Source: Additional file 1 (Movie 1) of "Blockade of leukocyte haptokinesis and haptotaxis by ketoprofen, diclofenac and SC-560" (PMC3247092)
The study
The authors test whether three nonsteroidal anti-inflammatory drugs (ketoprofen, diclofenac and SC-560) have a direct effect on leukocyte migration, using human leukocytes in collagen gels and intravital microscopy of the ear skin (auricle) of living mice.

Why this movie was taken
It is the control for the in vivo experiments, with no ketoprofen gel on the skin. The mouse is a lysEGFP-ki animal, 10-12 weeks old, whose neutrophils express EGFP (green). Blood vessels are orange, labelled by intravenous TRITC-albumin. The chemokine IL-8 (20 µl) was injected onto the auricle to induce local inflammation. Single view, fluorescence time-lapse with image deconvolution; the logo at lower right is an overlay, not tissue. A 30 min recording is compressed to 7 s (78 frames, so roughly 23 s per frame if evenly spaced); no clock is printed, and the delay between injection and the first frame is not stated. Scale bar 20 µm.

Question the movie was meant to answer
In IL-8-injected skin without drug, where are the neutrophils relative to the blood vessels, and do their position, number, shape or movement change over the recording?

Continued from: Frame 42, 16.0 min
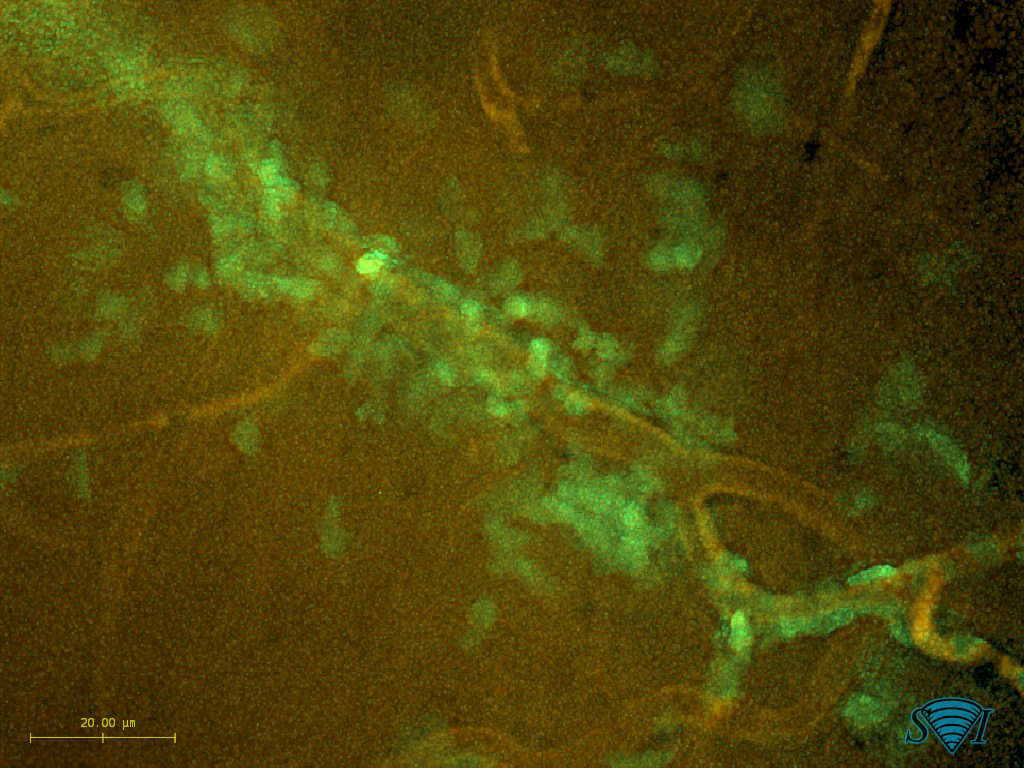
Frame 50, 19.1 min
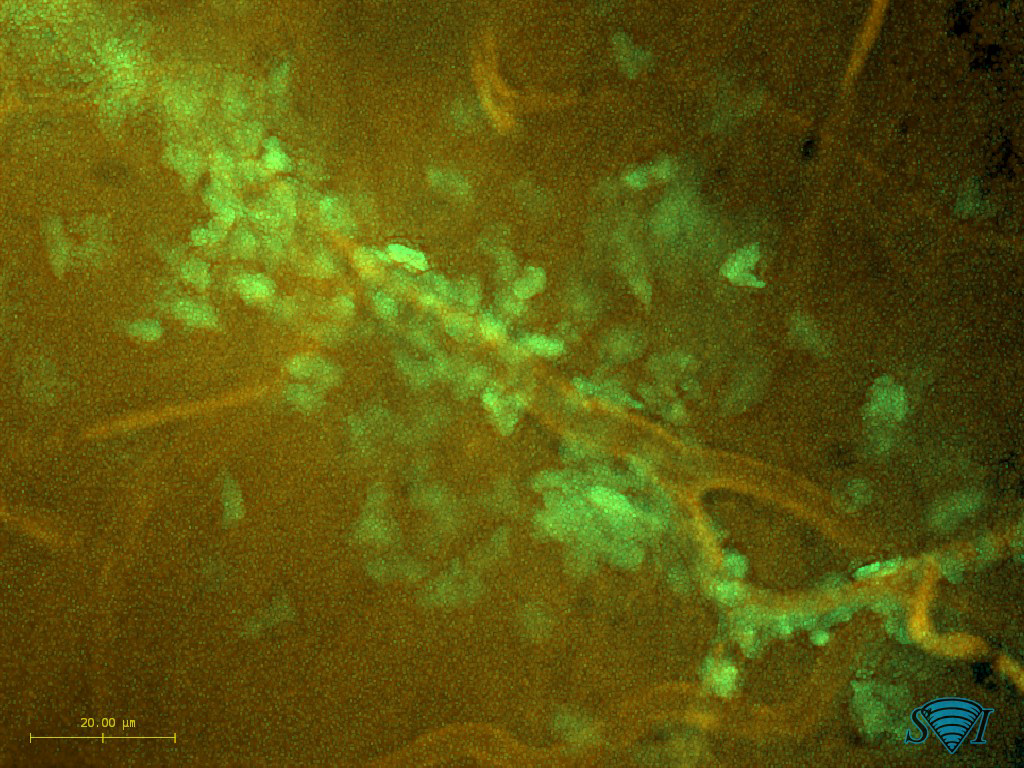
The bright neutrophil that arrested on the central vessel has switched from adhesion to crawling. It stays round and overlaps TRITC-albumin until about 17.1 min, then elongates and slides roughly 4 µm back toward the fork, against the presumed flow, ending just outside the brightest plasma edge. It stays the brightest body there and can be followed in every frame, while a dimmer part, its rear or a neighbour, remains on the plasma edge. That makes it a strong candidate for wall crossing, though luminal crawling could look the same.

On the cluster's outer side, a group of neutrophils streams into the dermis, first beside its edge at 16.0 min and spread as separate cells 15-20 µm beyond it by 19.1 min. The front advances over successive frames, so this is real dispersal, even if depth shifts exaggerate the number.

Beyond the upper flank, a dermal neutrophil travels about 6 µm, mostly alongside the vessel, by 17.5 min (4 µm/min), then slows and splits into two prongs, probably competing protrusions sampling direction. In the lower limb, the bright neutrophil probably moves about 7 µm deeper and rounds up. Rounded cells now bulge from the branch's lower side, suggesting individually attached neutrophils. The wall crowd remains substantial.

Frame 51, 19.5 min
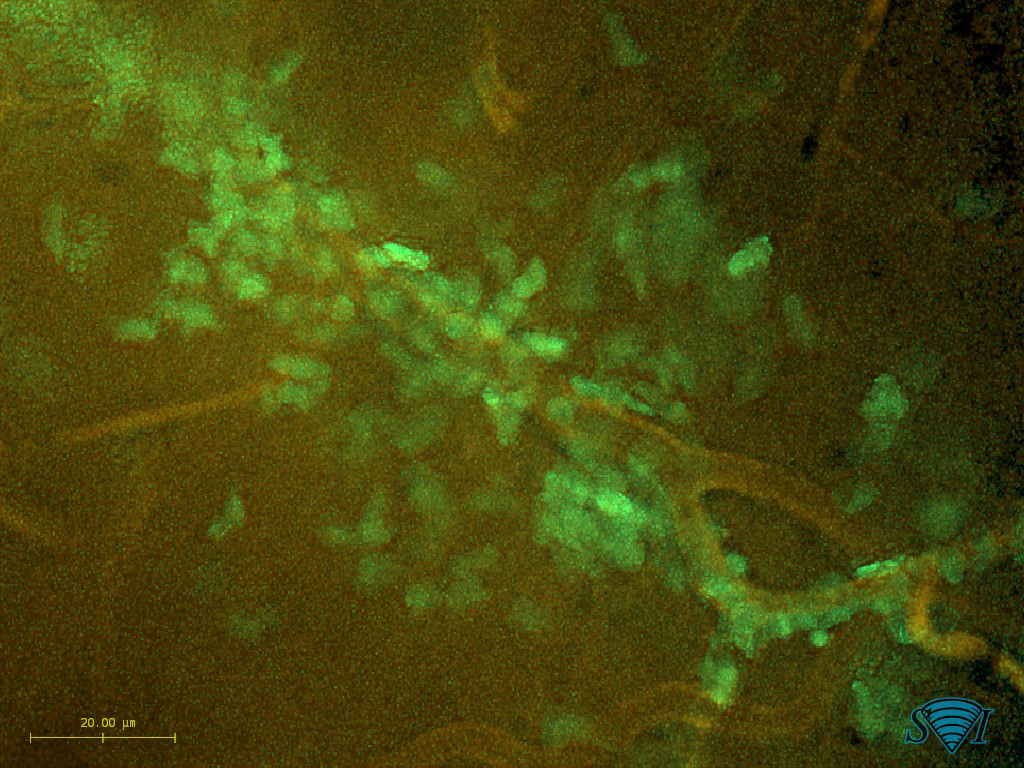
A dermal neutrophil beyond the upper flank appears to settle the contest between its two protrusions. Within about 23 s, its forked front gives way to one compact, elongated body angled away from the central vessel, its centre moving 2-3 µm that way. Probably the losing prong retracted as actin assembly concentrated in the other, re-establishing a single leading edge.

On the opposite side, neutrophils at the edge of the perivascular crowd and beside the end of a thin vessel move about 1-2 µm outward, within the usual crawling pace, though a small local tissue shift could contribute. Farther out, one cell extends a side lobe, and neighbours separate more clearly as background haze falls, so the extra outlines need not mean new arrivals.

The bright candidate for wall crossing stays in place, pausing after its slide, so crossing remains unproven. The cluster and the branch's attached cells persist, while the lower-limb neutrophil looks longer and dimmer but does not leave.

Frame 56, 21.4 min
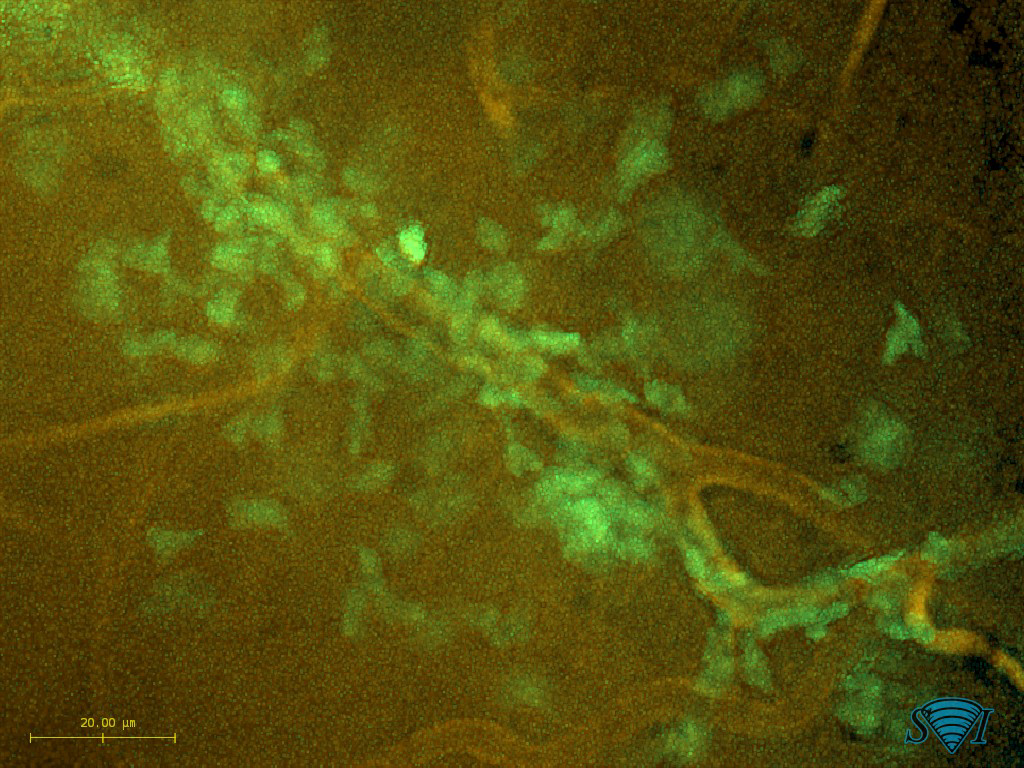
Neutrophils are releasing from vessel walls and completing short runs into the dermis. The bright candidate for crossing stays elongated along the plasma edge until 20.3 min, then within about 23 s pulls in its trailing end, rounds up and shifts 1-2 µm outward. Rear release, probably by myosin contraction, would fit the end of crossing, but its passage through endothelium is not resolved.

At the fork, an EGFP-positive body appears just off the outer wall at 20.6 min and by 21.4 min is drawn out to 7-8 µm, its narrow end pointing back to the wall. In mouse skin, extravasating neutrophils stretch like this while the rear stays caught on the vessel's basement membrane (PMC10431918).

Along the central vessel, a cell protruding from the wall separates and crawls 7-8 µm out (4 µm/min), becoming lobed. Opposite it, another pulls away by 5-6 µm while a bright neighbour remains, so release is individual.

The formerly forked dermal neutrophil now runs about 11 µm outward (6 µm/min), supporting the idea that choosing one front restores travel. The lower-limb neutrophil elongates and fades, probably crawling about 8 µm farther along, so it was delayed rather than lodged. The cluster and wall crowd persist.

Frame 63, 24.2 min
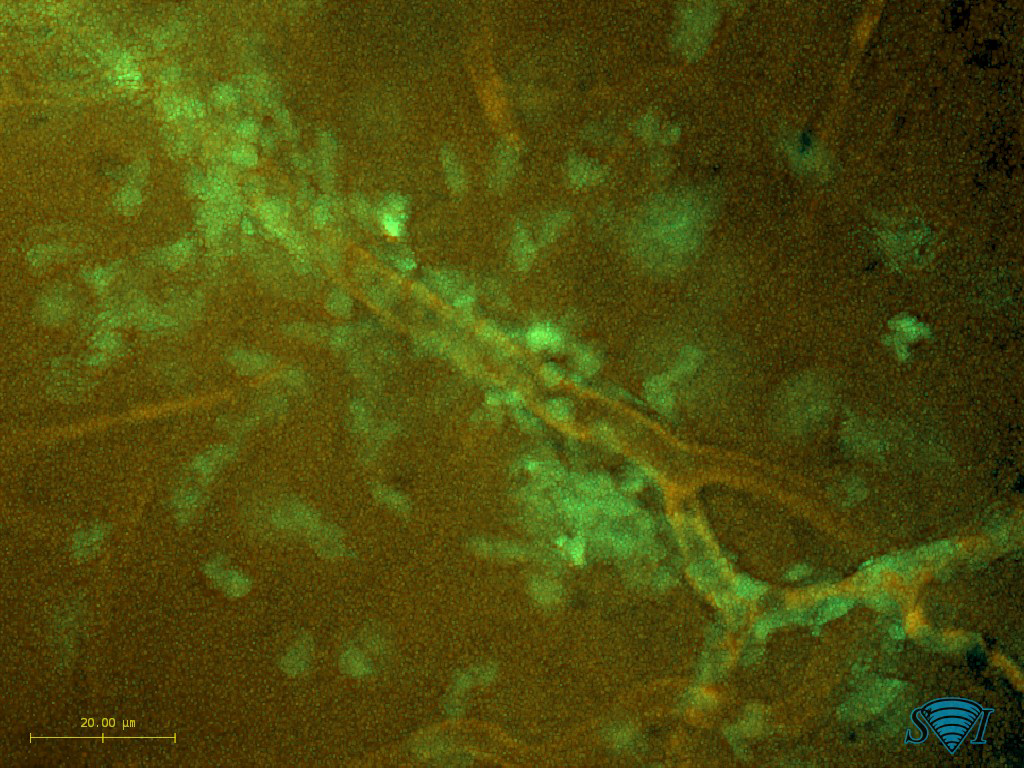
The neutrophils now sort more clearly by position: many hug the outer side of the central vessel, while the plasma column between them looks barer. From about 22.6 min, TRITC-albumin resolves as two margins along its middle stretch, with rounded cells strung outside the upper one. This supports a perivascular location for many cells that previously overlapped the lumen, although a fading side-vessel junction means a depth shift probably explains part of the clearing.

At the fork, the stretched cell lengthens to about 10 µm with its tail still at the wall until 22.2 min, then the tail thins and breaks contact by 23.4 min, freeing a rounded body in the dermis. This is the clearest rear release so far, although its earlier passage through the endothelium was not seen.

The bright crossing candidate shifts about 4-5 µm farther out and along the wall, with a dim cell now between it and the plasma, so it is very probably outside.

Nearby, a rounded neutrophil elongates and leaves the flank by about 8 µm, mostly between 22.6 and 23.8 min. A rod-shaped neighbour instead retracts, briefly re-extends and rounds up again without leaving, so protrusion alone does not produce travel. The cluster spreads slightly but persists.

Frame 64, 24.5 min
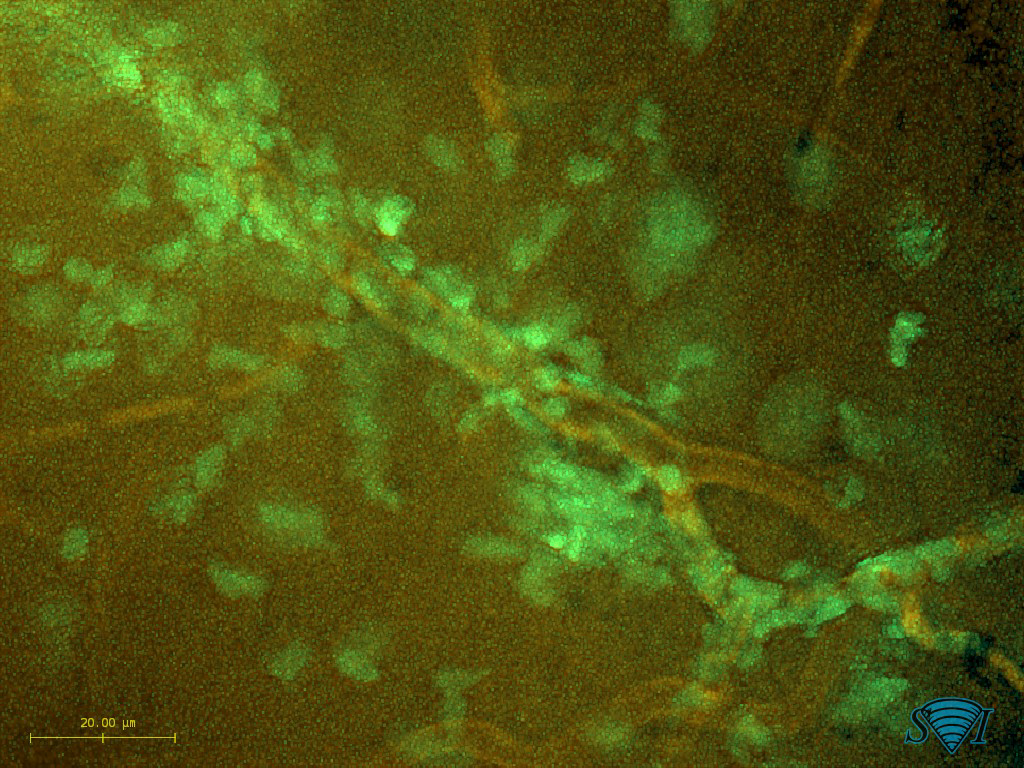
A neutrophil has probably just entered the central vessel from the limb leading to the fork. Within one frame interval, a rounded EGFP-positive cell about 4 µm wide appears where the two vessels join, squarely over TRITC-albumin, and the plasma just behind it looks fuller and brighter. Nothing similar lay beside the junction before, so delivery by blood or rolling from the limb is likelier than crawling, and would fit the flow direction suggested earlier. Emergence from another depth is possible, and arrest cannot yet be judged.

On the flank facing the cluster, a neutrophil at the wall now shows a slender body angled about 5 µm into the dermis, consistent with polarizing to leave. The far lobed cell narrows into an elongated form almost in place.

The former crossing candidate stays outside the plasma edge. Rounded cells reappear between the plasma margins as the side-vessel junction sharpens, so the barer column noted at 24.2 min was largely a depth effect.

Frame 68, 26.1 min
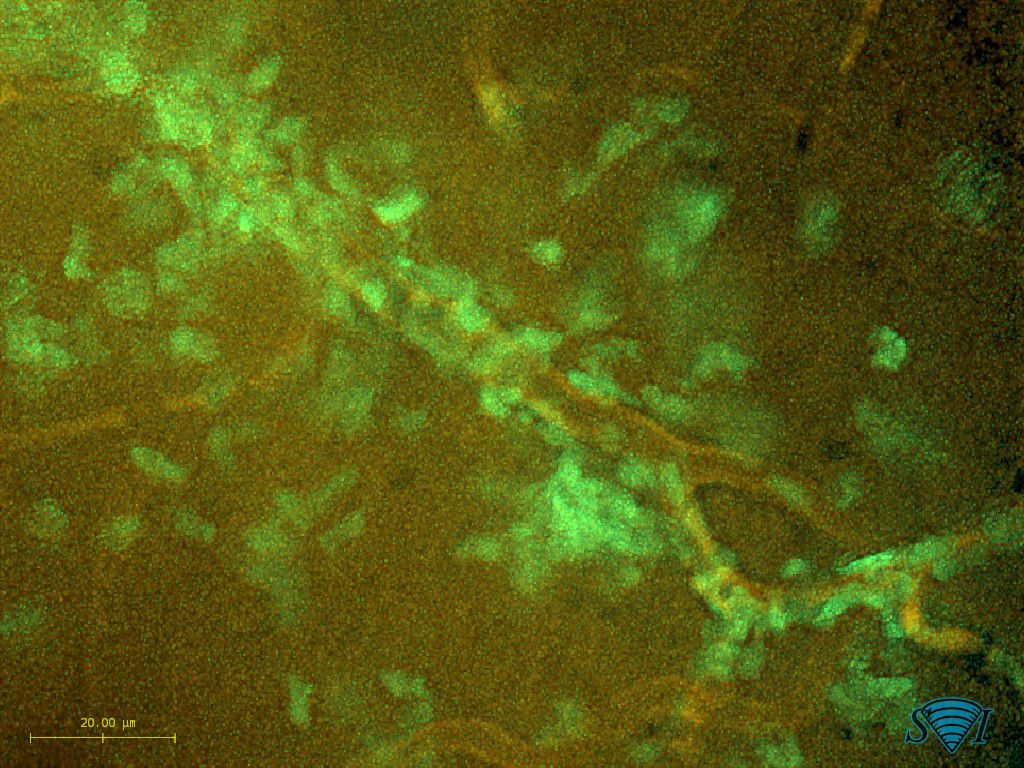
The neutrophil that entered the central vessel from the limb appears to have arrested at the junction, the question left open at 24.5 min. It remains within 1-2 µm for over a minute, then dims and lengthens against the wall by 26.1 min, consistent with firm adhesion followed by spreading, though focus may account for the dimming.

Beyond the upper flank, an elongated dermal body resolves into two cells: one rounds up and drifts about 3 µm, while its partner becomes spindle-shaped and travels roughly 7 µm outward (4-5 µm/min). They were probably touching neutrophils, so outline alone is again poor evidence of one cell. On the opposite side, another covers about 7 µm outward at the same pace, but the far lobed cell rounds up and shifts 2-3 µm back toward the vessel.

The former crossing candidate flattens into a crescent almost in place. The cluster looks more compact and now tapers to the vessel wall; cells may be converging, but a depth shift could produce this.

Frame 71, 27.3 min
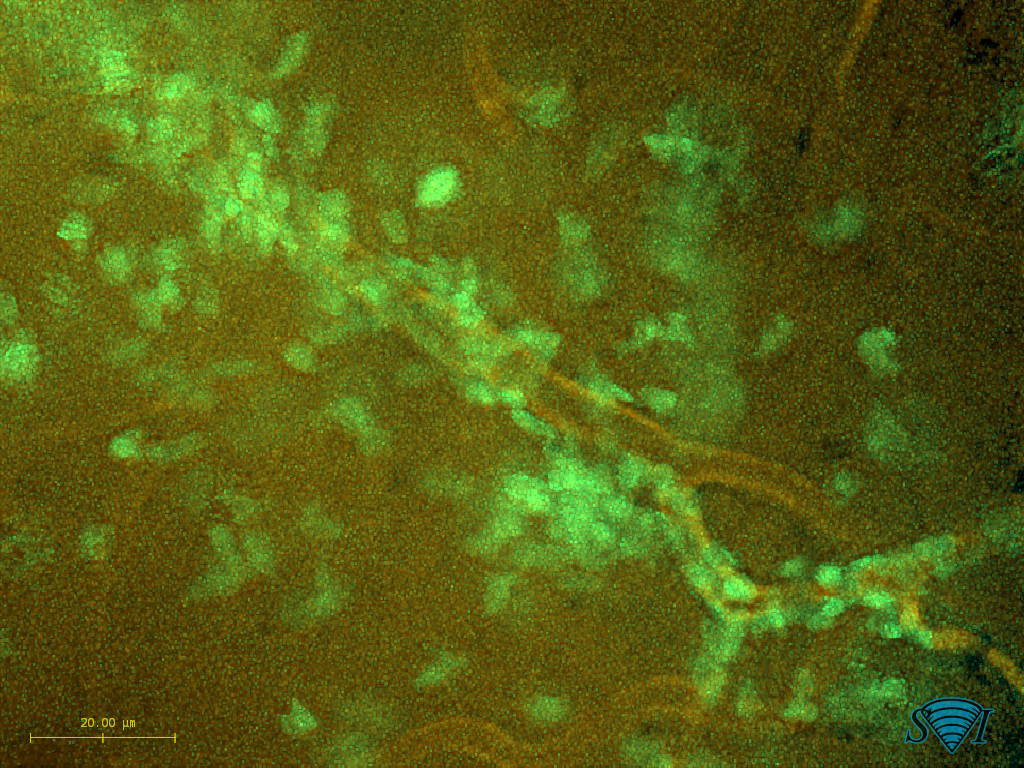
The former crossing candidate, now clearly free of the central vessel, makes its longest run yet. The bright crescent outside the upper flank elongates and crawls about 7 µm obliquely outward between 26.1 and 26.9 min (8-9 µm/min), then halts and rounds up, probably retracting its rear before repolarizing. It remains the same cell, followed in every frame, so a neutrophil that stopped on the plasma edge at 14.0 min is now migrating in the dermis. A dimmer cell lies between it and the wall, perhaps a follower. Another neutrophil, overlapping the end of a thin neighbouring vessel, separates from its plasma by about 6 µm; whether it emerged or merely visited is unclear.

Across the central vessel, a dermal cell travels about 5 µm roughly parallel to it, so migration is not purely radial.

At the fork, a bright rounded neutrophil appears in the last frame interval, probably delivered by blood or brought into focus. The cluster resolves into separate rounded cells as thin vessels fade, so its earlier tapering toward the wall was probably a depth effect, not convergence.

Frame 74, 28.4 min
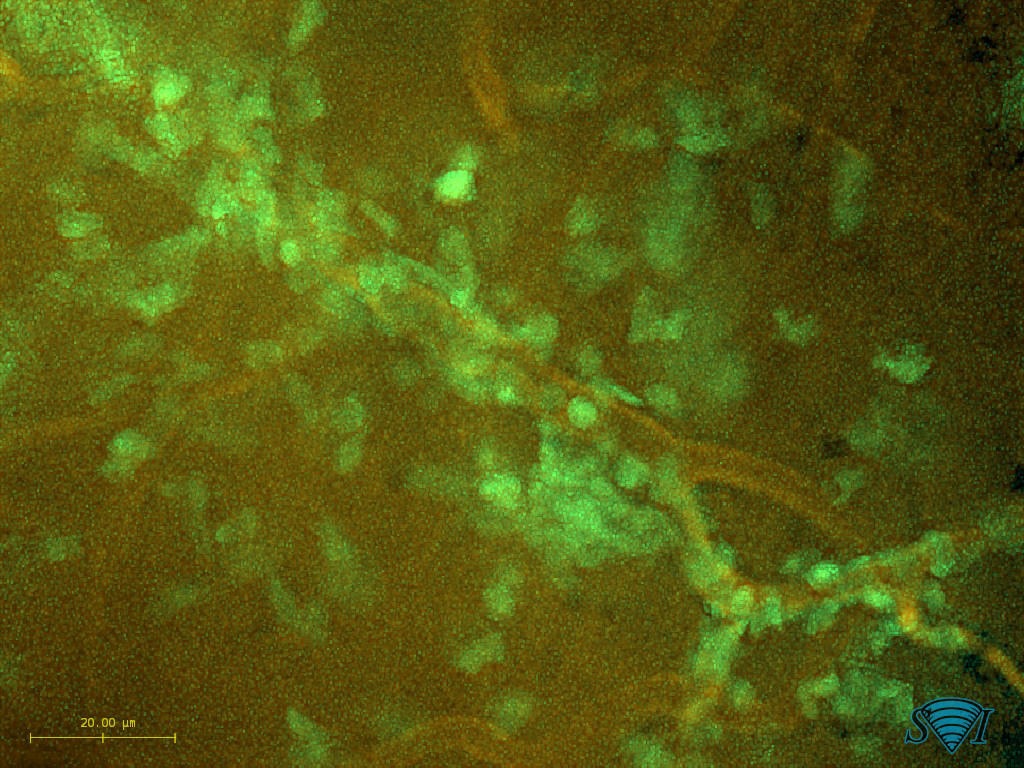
The central vessel is probably still receiving neutrophils while others leave its surroundings. In the last frame interval, a bright, spherical cell about 4 µm wide appears between the two TRITC-albumin margins of the barer stretch. Its unpolarized shape fits a cell just delivered by blood or rolling, though with one projected view it could have come from another depth; arrest cannot be judged. The rounded neutrophil at the fork stays within about 2 µm for over a minute, so it has probably adhered.

On the upper flank, an elongated body lengthens outward to about 9 µm while its base remains at the wall. It may be a neutrophil polarizing to leave, or two touching cells.

Dermal traffic stays mixed: a bright rounded cell separates from the cluster's edge and moves about 4 µm off, while one beyond the cluster crawls about 6 µm back toward it (5 µm/min). The former crossing candidate stretches and shifts only about 3 µm along the vessel, pausing after its run. The cluster persists, and a reappearing side vessel again signals a depth shift.

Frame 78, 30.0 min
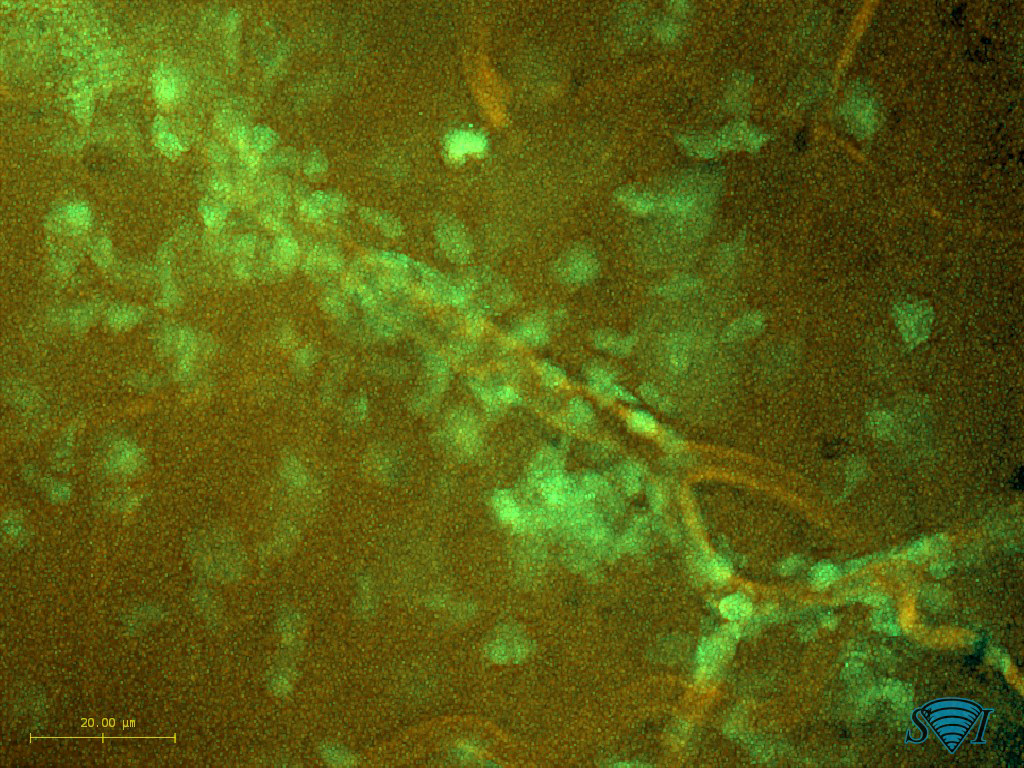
The spherical neutrophil between the central vessel's plasma margins has probably adhered: it keeps its place from 28.4 to 29.6 min and is only dimmer at 30.0 min, settling the earlier question of arrest. By then another bright cell overlaps TRITC-albumin farther toward the fork. Its sudden appearance fits delivery by blood or rolling, although it could come from another depth.

On the upper flank, the body anchored at the wall separates in the last minute, but its outer part barely advances. Either the cell retracted its rear or two touching neutrophils parted. Farther out, the former crossing candidate pours into a dimmer lobe ahead of it, then compacts after about 5 µm outward (3-4 µm/min), ending roughly 20 µm from the central vessel's axis. A forked cell instead shifts about 4 µm toward the vessel.

The cluster and wall crowd persist, while lower dermal cells blur with a depth shift. Over 30 min without ketoprofen, neutrophils remain concentrated around the vessel while individuals crawl through the dermis, mostly outward but not uniformly, and visible dermal cells end up far more numerous than at the start.

